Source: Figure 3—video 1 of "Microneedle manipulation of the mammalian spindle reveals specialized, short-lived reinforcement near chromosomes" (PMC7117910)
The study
The authors use a fine glass microneedle to pull on the metaphase spindle inside living mammalian PtK2 cells (rat kangaroo kidney epithelial line), and ask how kinetochore-fibers (k-fibers, the microtubule bundles that connect chromosomes to the spindle) are anchored in the spindle.

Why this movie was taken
It is an example of the longer pull, in an otherwise untreated cell. Microtubules are labelled with GFP-tubulin (grey); chromosomes are not labelled. The white circle marks the position of the microneedle, whose own fluorescence is not shown. The needle is placed next to an outer k-fiber and, from time 00:00, moved over about 60 s roughly perpendicular to the pole-pole axis, away from the spindle; pulls in this set averaged about 2.5 µm. Single panel, spinning disk confocal, maximum intensity projection, one frame every 4 s. The printed clock (min:sec) runs from -00:04 to 01:04. Scale bar 5 µm.

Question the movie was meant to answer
When an outer k-fiber is pulled sideways, how does its shape change along its length, and how does the rest of the spindle respond?

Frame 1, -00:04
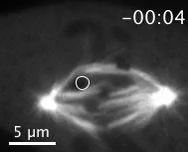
This PtK2 cell is in metaphase, holding a bipolar spindle at steady state: two bright GFP-tubulin poles about 12 µm apart, with k-fibers converging on each. Each k-fiber is a bundle of microtubules running from a kinetochore toward a pole, with plus ends at the kinetochore. From other work, its tubulin turns over and fluxes poleward while motors and crosslinkers, including dynein and NuMA, gather the minus ends at the pole. The unlabelled chromosomes probably occupy the dark gaps near mid-spindle where fibers end.

Non-kinetochore microtubules, many too dim to resolve here, surround the k-fibers and can link them to their neighbours. One such set may already show: from the inner edge of the outer k-fiber, a thinner tubulin bundle crosses the gap to its probable sister. That is where bridging fibers, which join sister k-fibers and contain the antiparallel crosslinker PRC1, lie in other cells including PtK1 [PMC4728446].

The pull tests where a k-fiber is held. If it is held only at its ends, it should pivot there and bend smoothly; if it is also anchored along its length, the anchored stretch should resist and keep its orientation.

The needle now sits just inside the outer k-fiber of one half-spindle, between it and an inner fiber. That outer fiber is continuous from pole to mid-spindle and already arched, its slope flattening past the needle; this is probably mostly the spindle's natural outline, though needle placement may have added some curvature.

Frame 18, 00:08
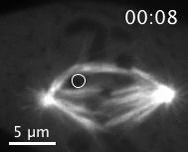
The pull has only begun, and the outer k-fiber is starting to yield locally while its mid-spindle stretch keeps its orientation. The needle has moved roughly 0.5 µm, mostly toward the near pole and partly outward, and the fiber's bend has shifted poleward with it; the segment between pole and bend now bows slightly more. Past the bend, toward the chromosomes, the fiber still runs nearly parallel to the pole-pole axis. Lateral crosslinks could hold it that way, but this was its resting shape, so the test has barely started.

The near pole has shifted about 0.3 µm and the far pole about 0.2 µm in the pull direction, with their separation almost unchanged. About 0.1 µm of this came before the needle moved at all, so slow drift or spindle movement contributes and these small shifts cannot yet be read as force carried through the spindle. The inner fiber beside the needle dims and the outer fiber's polar end brightens as the near pole appears smaller, which suggests a focus or tilt change rather than tubulin loss or gain.

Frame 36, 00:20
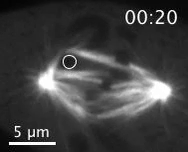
The spindle is now giving way mainly by turning. The needle moved about 2.2 µm in 12 s, and the near pole followed it outward by about 2 µm, whereas the far pole shifted only about 0.5 µm. Pole separation barely changed, so the pole-pole axis rotated by roughly 7°. Such unequal pole movement argues against simple cell drift: force on one k-fiber is transmitted to the near pole and its other fibers, which move with it.

The needle has also approached the near pole along the spindle, and the outer k-fiber bends more sharply around it. Past the bend, its chromosome-side stretch stays straight and rotates mostly with the axis, tilting only a few degrees more. Crosslinks to neighbouring microtubules probably restrain it, but bundle stiffness and tension could also keep it straight. The short polar stretch beside the needle has dimmed, probably through tilt or defocus, though microtubule loss or breakage cannot be excluded.

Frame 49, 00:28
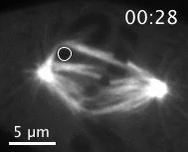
The spindle keeps turning as a linked body while the outer k-fiber stays bent at the needle. The needle advanced about 1 µm, outward and toward the near pole, and that pole followed by about 0.9 µm. The far pole moved only about 0.4 µm, so the axis rotated another 3° or so at nearly constant length. K-fiber ends near mid-spindle shifted about half to three-quarters as far as the near pole, as expected for rotation combined with a smaller shift of the whole spindle.

The outer fiber's chromosome-side stretch again turned by about 3°, matching the axis, so it gained little tilt relative to the spindle. That fits lateral anchorage, though bundle stiffness and tension remain alternatives.

The polar stretch around the needle is slightly brighter than at 00:20 and traceable to the pole, so the fiber is not fully severed. It is still about a third dimmer than at 00:16, while the stretch past the bend has kept its brightness. Tilt or defocus where the fiber wraps the needle is likely, but loss of some microtubules there remains possible. What persists of this stretch probably carries the pull to the pole, where crosslinked minus ends hold the fibers together.

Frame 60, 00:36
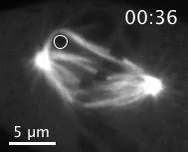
The spindle is still turning under load, and the outer k-fiber now starts to deform relative to it. The needle advanced about 1.3 µm, mostly outward, and the near pole kept pace. The far pole moved only about 0.7 µm, largely toward the other half, so the axis turned another 5° or so at nearly constant length.

The outer fiber's chromosome-side stretch no longer just follows the axis. It steepened by about 13° beside the needle but by only 7-10° toward mid-spindle, where it flattens slightly, giving a faint bend opposite in sense to the one around the needle. Stiffness and tension alone would tend to keep this stretch straight, so the reverse bend favours restraint near the chromosome, probably by crosslinks to neighbouring microtubules; a kinetochore that resists pivoting could also contribute. The bend is small and has only just appeared, so it needs to persist.

The near half's k-fiber on the side away from the needle turned by about 7°, slightly more than the axis. Its kinetochore end, like the rest of the probable plate, is lagging behind the line joining the poles, so the linked spindle is also giving a little: k-fibers swing about the near pole as the pole is drawn outward. The pulled fiber remains continuous to its pole.

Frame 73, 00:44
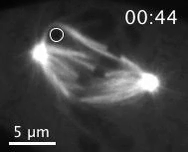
The spindle keeps yielding mainly as a linked body, and the outer k-fiber now holds its reverse bend. The needle and near pole each moved a further 0.8-0.9 µm, mostly in the first 4 s, while the far pole moved about 0.5 µm. The pole-pole axis turned only another 2° or so, again at nearly constant length.

The outer k-fiber is still steep just past the needle and flatter toward its chromosome end. This persistence strengthens the case for restraint near the chromosome, though a kinetochore that resists pivoting remains possible.

The thin tubulin bundle that has spanned the sister gap since before the pull is still there. It leaves the inner edge of the k-fiber before the k-fiber ends and runs straight on to the probable sister, so the two now look like a splayed pair near the chromosome. If it is a bridging fiber, it could couple the sisters and help hold the chromosome-side stretch in line; PRC1 is a candidate crosslinker, but is not labelled here. The gap between the two ends has not visibly widened.

The polar stretch has dimmed again, as it did earlier before partly recovering, so breakage cannot be inferred.

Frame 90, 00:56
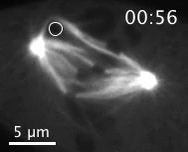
The outer k-fiber now carries a clear double bend, partly holding its orientation near the chromosome while the needle deforms it closer to the pole. Just past the needle it slopes about 38°, up from roughly 34°, but over its last 2 µm before the chromosome it flattens to about 28°, some 10-12° from the pole-pole axis. The reverse bend lies about 2 µm from the fiber's end, as if the tether acts over a stretch of the fiber rather than only at the kinetochore. Local crosslinks there probably resist pivoting. The thin bundle continues along the inner side of this flattened stretch to the sister fiber, lying closer still to the axis direction, which fits a bridging fiber acting as the tether, though kinetochore resistance could still contribute.

The needle advanced about 0.8 µm by 00:52, then stopped or eased back slightly. The near pole moved outward by a similar amount and the far pole about 0.3 µm, turning the axis another 2° or so. The fiber's shape persists during this brief hold, so the restraint has not visibly let go within seconds. The polar stretch brightened at 00:52 and faded again by 00:56. Such quick swings suggest focus or tilt more than growth and loss of microtubules, and a faint trace still reaches the pole, but partial loss there cannot be excluded. The gap between sisters has not clearly widened.

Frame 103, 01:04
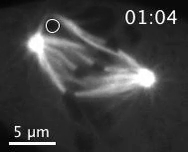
The spindle now answers the renewed slow pull mainly by translating rather than turning. The needle moved another 0.4 µm or so, and both poles followed by roughly 0.3-0.4 µm, leaving pole separation and axis angle essentially unchanged. Force entering through one k-fiber therefore reaches the far half too, probably through crosslinked microtubules spanning the spindle centre. K-fiber ends on the side away from the needle moved less, about 0.2 µm, and the cell edge facing the pull moved less than 0.1 µm, which argues against pure cell drift, though these shifts are small.

The outer k-fiber keeps its double bend: curved around the needle, then flattening near its chromosome. Its gap to the probable sister has not widened, and the thin bundle still runs alongside to that sister. The chromosome-side restraint has thus survived to the end of the pull. A bridging fiber, perhaps crosslinked by PRC1, remains the likely tether, but this untreated cell cannot separate its role from kinetochore resistance. A faint polar stretch still joins the fiber to its pole, so it has not visibly detached, but that stretch stays dimmer than early in the pull and may have lost some microtubules.

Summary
In a PtK2 metaphase spindle, k-fibers link kinetochores to focused poles, and crosslinked microtubules tie them to their neighbours and the opposite half. Pulling one outer k-fiber therefore loads the whole structure. By 00:20 the near pole was following the needle closely while the far pole lagged, so the spindle mainly rotated. By 01:04 the needle had moved about 6.9 µm, the near pole 6.4 µm and the far pole 3.0 µm. The axis had turned about 20°, with pole separation staying within about 0.5 µm of 12 µm, and the last 8 s were mostly translation. The cell edge facing the pull moved only about 0.7 µm throughout, so drift explains little of this.

The pulled k-fiber bent around the needle from early on. A faint reverse bend nearer the chromosome appeared by 00:36, persisted at 00:44 and was clear from 00:56 to the end. The fiber's stretch around the needle dimmed abruptly at 00:20 and recovered only partly and briefly, so it stayed traceable to its pole but may have lost some microtubules. The gap to the probable sister stayed near 1.6-1.8 µm. A thin bundle, probably a bridging fiber, spanned that gap from before the pull to its end.

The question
The k-fiber bends unevenly. It curves sharply around the needle, then curves the opposite way about 2 µm before its end and flattens toward the chromosome, lying 10-12° from the pole-pole axis there against about 20° beside the needle. This suggests anchorage along that stretch rather than free pivoting at the kinetochore. The rest of the spindle rotates and translates as a linked body, nearly keeping its length, but gives a little: the probable metaphase plate lags about 1 µm behind the line joining the poles, so k-fibers also swing about their poles.

The movie answers the shape and response parts clearly (-00:04 against 00:36, 00:44 and 01:04), but the anchoring mechanism only partly, because neither chromosomes nor crosslinkers are labelled. Fiber stiffness and kinetochore resistance could contribute. In other work, modelling of such pulled fibers needed lateral anchorage over about 3 µm, since a stiff kinetochore alone put the reverse bend too close to the chromosome [PMC9642996]. In this study's PRC1-depleted example, the pulled fiber bows in one sense up to its end, which supports PRC1 as part of the tether.

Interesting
1. The probable metaphase plate, judged from gaps between sister fibers, turned about 22° with the axis and kept most of its 6.6 µm span (6.2 µm at the end), yet moved outward about 1 µm less than the midpoint between the poles. Chromosomes may be coupled stiffly enough to turn with the spindle but held back by drag or by the far half. I am fairly confident of the rotation and lag, less of the cause. Label chromosomes and compare PRC1-depleted cells at several pull speeds.

2. The pulled k-fiber's projected contour may have lengthened by about 1 µm. Plus-end growth could have continued while depolymerization at the pole stopped, as in other needle work [PMC10348741]. My confidence is low, because tilt, unclear ends and the dim polar stretch could mimic this. Photomark the fiber's tubulin and track it in three dimensions.

3. In the spindle's own frame, the needle moved outward only about 0.5 µm but poleward about 2.7 µm. The spindle may yield by turning because its poles are weakly held to the cortex. I am confident of the geometry, unsure of the cause. Ablate astral microtubules or inhibit cortical dynein, repeat the pull, and record recovery after release.

